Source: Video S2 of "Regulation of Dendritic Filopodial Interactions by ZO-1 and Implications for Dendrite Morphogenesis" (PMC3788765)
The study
The authors culture hippocampal neurons from embryonic day 18 rats and film or stain them in the first days in vitro (DIV). They raise or lower ZO-1, an actin-binding protein already known to associate with the nectin and cadherin adhesion systems, and examine the dendrites and the filopodia (fine, thin protrusions) on them.

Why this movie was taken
It is the control for a matching movie of neurons overexpressing HA-tagged ZO-1. The neuron carries EGFP plus the empty vector, so its ZO-1 level is not experimentally raised. There is a single greyscale panel; the white signal is EGFP, which shows the shape of the transfected cell and does not report ZO-1 or any adhesion protein. Untransfected cells are not labelled. Images were taken every 30 min from 5 to 6 DIV on a spinning-disc incubator microscope with a 20x lens. No clock or scale bar is visible in the frames supplied.

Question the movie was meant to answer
How do the dendrites and filopodia of a control neuron behave over about a day, including any contacts between filopodia?

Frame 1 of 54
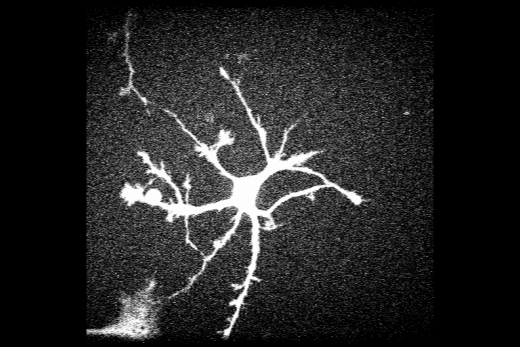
This is a young rat hippocampal neuron at 5 DIV, still building its dendritic tree. Its cell body feeds several tapering primary processes, which microtubules support and actin-rich tips extend. Filopodia form along them when bundled actin polymerizes against the membrane, and they retract when rearward flow and disassembly win. In cultured neurons many last only minutes, so 30-min sampling will mainly reveal the persistent ones. A filopodium that touches another membrane can be held there by nectins and cadherins, which ZO-1 can link to actin. With ZO-1 not experimentally raised, this neuron shows how often such contacts form and how long they last at baseline.

The neuron is already multipolar. The longest, thinnest process is probably the axon, though no axonal marker confirms it. Several dendrites end in broad, ragged tips that are probably growth cones, and short filopodia stud their shafts, clearly so on the long dendrite opposite that thin process. A slender branch from the thickest dendrite reaches a neighbouring process of the same cell, and two other dendrites meet on the far side; at this resolution, adhesion and simple crossing look alike. The faint, spread cell nearby also carries EGFP and may be glial. Unlabelled partners would be invisible, and one frame cannot show which protrusions are moving.

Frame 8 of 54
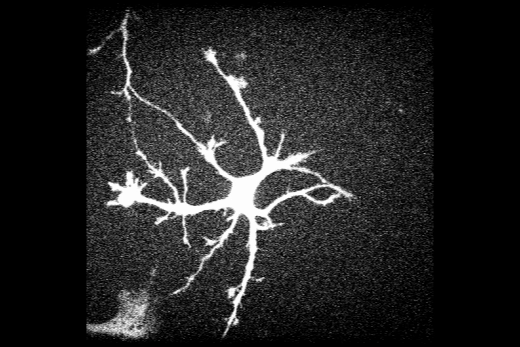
Over these 3.5 hours the neuron builds and abandons contacts between its own processes while its arbor changes little in overall plan. The slender branch between the thick dendrite and its neighbour lets go, touches again, then withdraws to a stub, so that earlier contact was not stably anchored. The opposite branch of the same dendrite elongates while the probable axon extends a short protrusion toward it; a thread spans them by frame 6 and thickens by 7. The bridge persists but is already thin and beaded, perhaps from stretching. On the far side, the two dendrites still meet, and a side branch now closes a second loop there.

The probable axon refills its thinnest stretch. That stretch is a bare thread until frame 4; at 5 a thick, filopodia-studded swelling occupies the shaft, and afterwards the thread is a continuous, thicker process. This fits the growth-cone-like actin waves that travel from soma to tip and widen the shaft in young hippocampal neurons (PMC4805541), although EGFP does not report actin. The axon also adds a distal branch. The thick dendrite's growth cone spreads into finger-like protrusions, while the axon's proximal side branch shortens. Such turnover fits local competition between actin assembly and retraction, with adhesion sparing only some contacts.

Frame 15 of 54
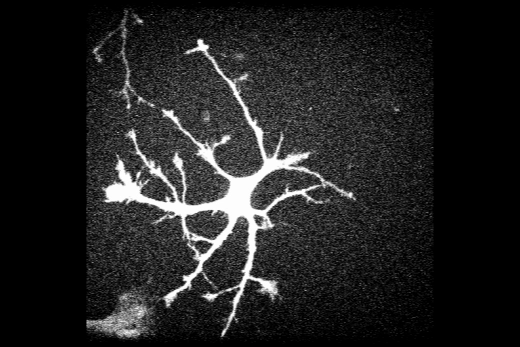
The neuron now shows a wide range of contact lifetimes. The bridge to the probable axon parts within 30 minutes, re-forms by frame 10 with a swelling partway along it, holds as a thinning strand through 12, then has all but gone by 13; the dendritic branch dwindles but survives and ends in a knob. By contrast, the thick dendrite's lower branch meets a side branch from the adjacent dendrite an hour into the interval. That contact lasts at least 2.5 hours, and a second strand comes to link them. Probably adhesion coupled to actin holds it against retraction, although EGFP cannot distinguish this from overlap.

The receiving dendrite thickens and gains a broad tip. It also sends a thin filopodium that meets the next dendrite's new side branch by 12. The two stay joined or nearly so through 15, at least 1.5 hours, even where the filopodium thins to a beaded thread, so this filopodial contact outlasts the minutes typical of free filopodia. Across the cell, the second loop opens while the main dendrite crossing persists. A swelling advances outward along the probable axon, while the stretch beyond it, which was continuous earlier, fades again to a thread; thinning is therefore likelier than a break.

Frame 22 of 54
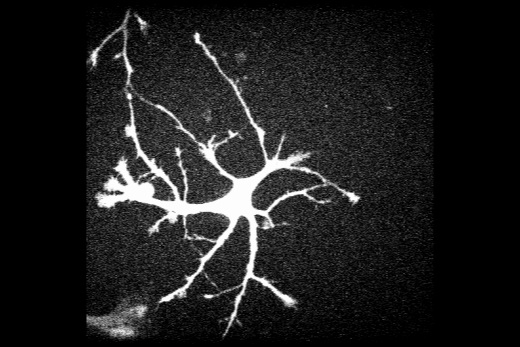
The neuron keeps probing its own arbor, and repeated contact does not guarantee a lasting one. The thick dendrite's long branch grows to the probable axon's distal shaft and joins it within an hour, parts, then rejoins by 21; both have a swelling near the join, perhaps growth-cone-like actin activity. The axon's proximal side branch reaches the neighbouring long dendrite, thins to a thread and withdraws, as if retraction outcompeted adhesion. Between the two lower dendrites, the existing filopodial bridge thickens into a smooth arc at 16, then thins to a beaded thread that barely closes by 22, about five hours after it formed. Filopodial contact can therefore last hours in this control neuron, though overlap remains possible.

The thick dendrite's lower-branch contact also persists: one strand has survived about six hours while its companion fades, which suggests individually anchored links. The far dendrite crossing remains but is thinner. One lower dendrite's tip swells over the spread cell at 17 and pulls back by 19. Meanwhile, the thick dendrite's growth cone divides into several lobes, and another dendrite's side branch lengthens, so net growth continues amid this turnover. The axon's faded stretch is still only a thread, but a continuous one.

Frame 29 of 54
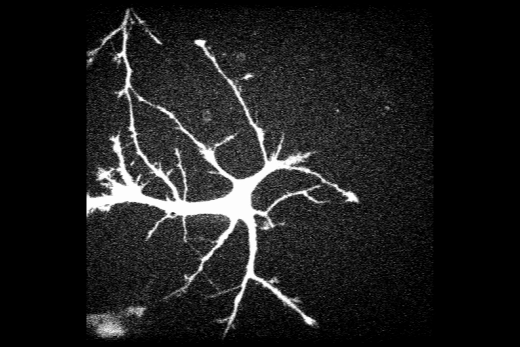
Contact stability now changes places: long-lived links weaken while previously unstable ones hold. The thick dendrite's lower-branch strand stays joined until about frame 25, then breaks by 27, after roughly 7.5 hours, leaving faint remnants. If adhesion held it, that anchorage was reversible. On the far side, the main dendrite crossing thins to a thread by 29, although the second loop there re-closes from 24 to 27. By contrast, the long branch's join to the probable axon lasts throughout, now at least four hours, so repeated attempts can precede persistence. A swelling probably travels up that branch to the join by frame 23, as in an actin wave, and the axon's faded segment partly regains calibre.

Between the lower dendrites, the filopodium draws back to a knob at 23, rejoins the opposing side branch by 24, lapses at 27 and returns as a faint thread. The axon's proximal branch reaches or nearly reaches the long dendrite from 26 to 28, then shortens. Meanwhile, the thick dendrite's growth cone resolves its lobes into slender branches as its main shaft grows out of view, and a lower dendrite's branch lengthens, so growth and contact turnover proceed together.

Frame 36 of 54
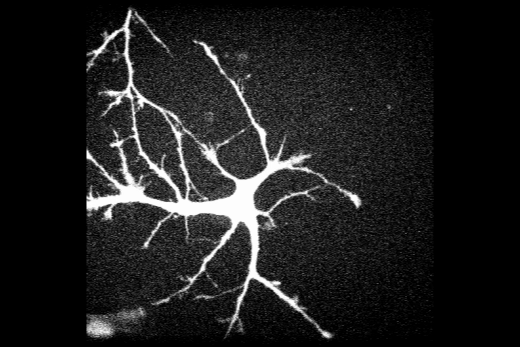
The neuron now seems to use an established contact as a path for growth. The long branch's join to the probable axon has lasted about 7.5 hours, and from 33 a thick, filopodia-studded front advances from it along the axonal shaft toward the soma. By 35 it meets the thick dendrite's knobbed upright branch, and a swelling lies near that branch's base; by 36 fine protrusions splay there. The axon thickens only as far as this join, while its stretch nearer the soma stays thin. Parallel strands at the junction suggest that the long branch's growth cone crawled along the axon and switched tracks, as adhesion coupled to actin could allow. An actin wave inside the axon is less likely, because in younger cultured hippocampal neurons such waves run almost only from soma to tip (PMC4805541). The upright branch may instead have reached the axon as a swelling passed.

The axon's proximal branch touches or nearly touches the long dendrite repeatedly from 31, without a steady hold. The thick dendrite's lower-branch link re-forms by 32, then fades, while the lower dendrites' filopodial bridge flickers and has parted by 35. A lower dendrite keeps lengthening, so stabilization remains local.

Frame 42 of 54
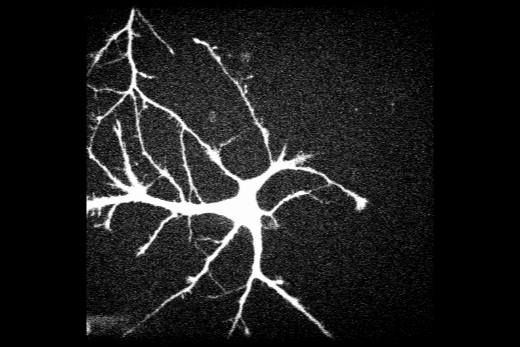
The neuron consolidates contacts near the probable axon and adds one at a distance. The two strands beside the upright branch have merged into a single junction by 37, as if neighbouring membranes zippered together, and that join lasts to 42; a small fork also keeps the branch's base attached to the thick dendrite at two points. The long branch's join to the axon has now held about 10.5 hours. From this junction a knobbed, growth-cone-tipped branch emerges and extends from 38; by 41 it meets another branch of the thick dendrite, and the arc persists, thinner, at 42. That resembles capture of an advancing tip followed by stretching or loss of cytoplasm, though overlap remains possible.

Other contacts still fail. A bridge from the knobbed upright process left by the old growth cone to the long branch thickens at 37, then has gone by 39. The axon's proximal branch falls short of the long dendrite. The thick dendrite's lower-branch link returns at 38, then weakens by 40. The lower dendrites' filopodial bridge re-forms by 38 and persists as a thin, intermittent strand, while one of those dendrites lengthens markedly, its tip reaching the spread cell at 41 as that cell leaves the field.

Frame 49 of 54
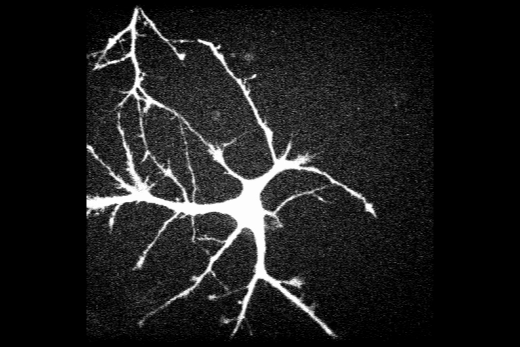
The neuron swaps one contact between its own processes for others nearby. The arc formed from the axonal junction thins until continuity is lost by about 45. Its junction-side remnant then meets or nearly meets the knobbed upright process by 47 and forms a continuous path at 48, which thins by 49, so a failed link can leave a branch ready for another partner. By 48 the long dendrite's tip also joins the probable axon's distal side branch; that bridge thins within 30 minutes.

The long branch's join to the axon has now lasted about 14 hours. The thick dendrite's lower-branch link re-forms by 43 and remains, while the axon's proximal branch reaches the long dendrite only briefly. One lower dendrite, stretched straight beside the departing spread cell at 42, loses its long, thin end within 30 minutes as that cell all but leaves the field, then slowly regrows. Loss of an attachment to the cell or local cytoskeletal collapse could each explain the retraction; EGFP shows neither. The other upright branch and adjoining axon thin after 45 without detaching, so a contact can outlast loss of local cytoplasm.

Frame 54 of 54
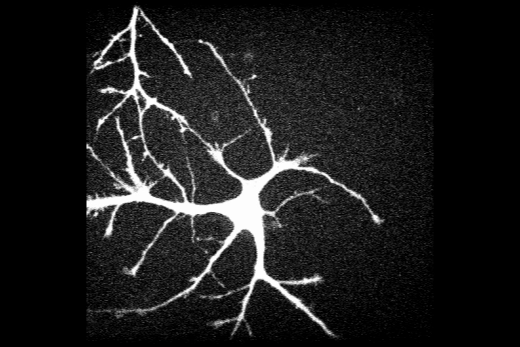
The neuron again uses the probable axon as a track. From 52 to 54 a thick, filopodia-studded front advances along the shaft from the long branch's junction toward the soma, and a knob appears on the upright branch just below its join. The thickening again stops near that join while the axon nearer the soma stays thin, supporting my earlier suggestion of track switching, though a cytoplasmic swelling could look similar. The upright branch below the knob fades until its continuity is uncertain, so its join no longer has a clear supporting shaft. The long branch's join has held about 16.5 hours and may be zippering as neighbouring strands merge.

Weaker links fail. The knobbed upright process separates by 50, and its former partner grows past it. The bridge between the long dendrite and the axon's distal branch fades almost completely as that branch elongates. The thick dendrite's lower-branch link fragments, and the lower dendrites' filopodial bridge no longer clearly closes.

One lower dendrite regrows out of view by 52, and side branches lengthen. At baseline, then, a few contacts persist amid frequent loss and growth; EGFP leaves adhesion itself unproven.

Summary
This cultured neuron extends its arbor while making, losing and remaking contacts between its own processes. Probably actin assembly drives the tips, retraction withdraws them, and adhesion holds some contacts. At 0 h it is already multipolar. By 3.5 h one contact has been lost and another gained. The thick dendrite's lower branch joins its neighbour from about 4.5 h to 12 h, breaks by 13 h, and later re-forms intermittently. A filopodial bridge between the lower dendrites forms by 5.5 h and lasts about five hours before parting at 11 h. The long branch makes a failed attempt on the probable axon, then rejoins by 10 h and stays to the end (26.5 h). Thick, filopodia-studded fronts advance along the axon toward the soma from 16 h and again from 25.5 h. The upright branch joins the axon by 17 h, thins after 22 h, and is barely traceable at the end. The far dendrite crossing thins to a thread by 14 h and is no longer clearly closed at 26.5 h. Growth is uneven: the thick dendrite leaves the field and lower dendrites lengthen, while the opposite side extends modestly.

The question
Partly answered. Dendrites remodel continually, and contacts last from under 30 minutes to at least 16.5 h. The filopodial bridge between the lower dendrites repeatedly connects and parts: it holds or nearly holds from frame 12 to about 22, parts at 23, rejoins by 24, flickers, is parted by 35, re-forms by 38, and is not clearly closed at 54. The lower-branch link (about frames 10 to 25) and the axonal join (21 to 54) show longer persistence, though these involve branches rather than simple filopodia. Sampling every 30 minutes misses most brief filopodia, EGFP cannot distinguish adhesion from overlap, and unlabelled partners are invisible. One control neuron cannot establish a ZO-1 effect.

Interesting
First, growth fronts appear to travel along the probable axon toward the soma (frames 33 to 36 and 52 to 54), and both stop near the upright branch's join while the axon nearer the soma stays thin. A sister branch may be using it as a track. An actin wave inside it is less likely, since in younger cultured hippocampal neurons such waves run almost only from soma to tip (PMC4805541). I am moderately sure of the movement, unsure of its cause. Differently labelled membrane and actin, imaged every minute with axonal markers, would separate these.

Second, the axon's distal shaft repeatedly empties to a thread and refills. It first refills at frame 5, before the long branch reached it, and thins again from 10 or 11 while a bridge was still attached, so contact is not required. The lasting thickening comes as the front passes at 34. Passing waves of cytoplasm, or a second process lying along the shaft, could each explain this. Photoactivating GFP in the axon or the long branch would show whose cytoplasm fills it.

Third, contacts recur at the same places after breaking, as at the lower-branch link and filopodial bridge. Residual adhesion sites or membrane tethers might guide reattachment, or geometry alone might suffice. Recurrence is fairly clear; memory is a guess. Labelled nectin and N-cadherin, adhesion blockade, and comparison with randomized branch positions would help.

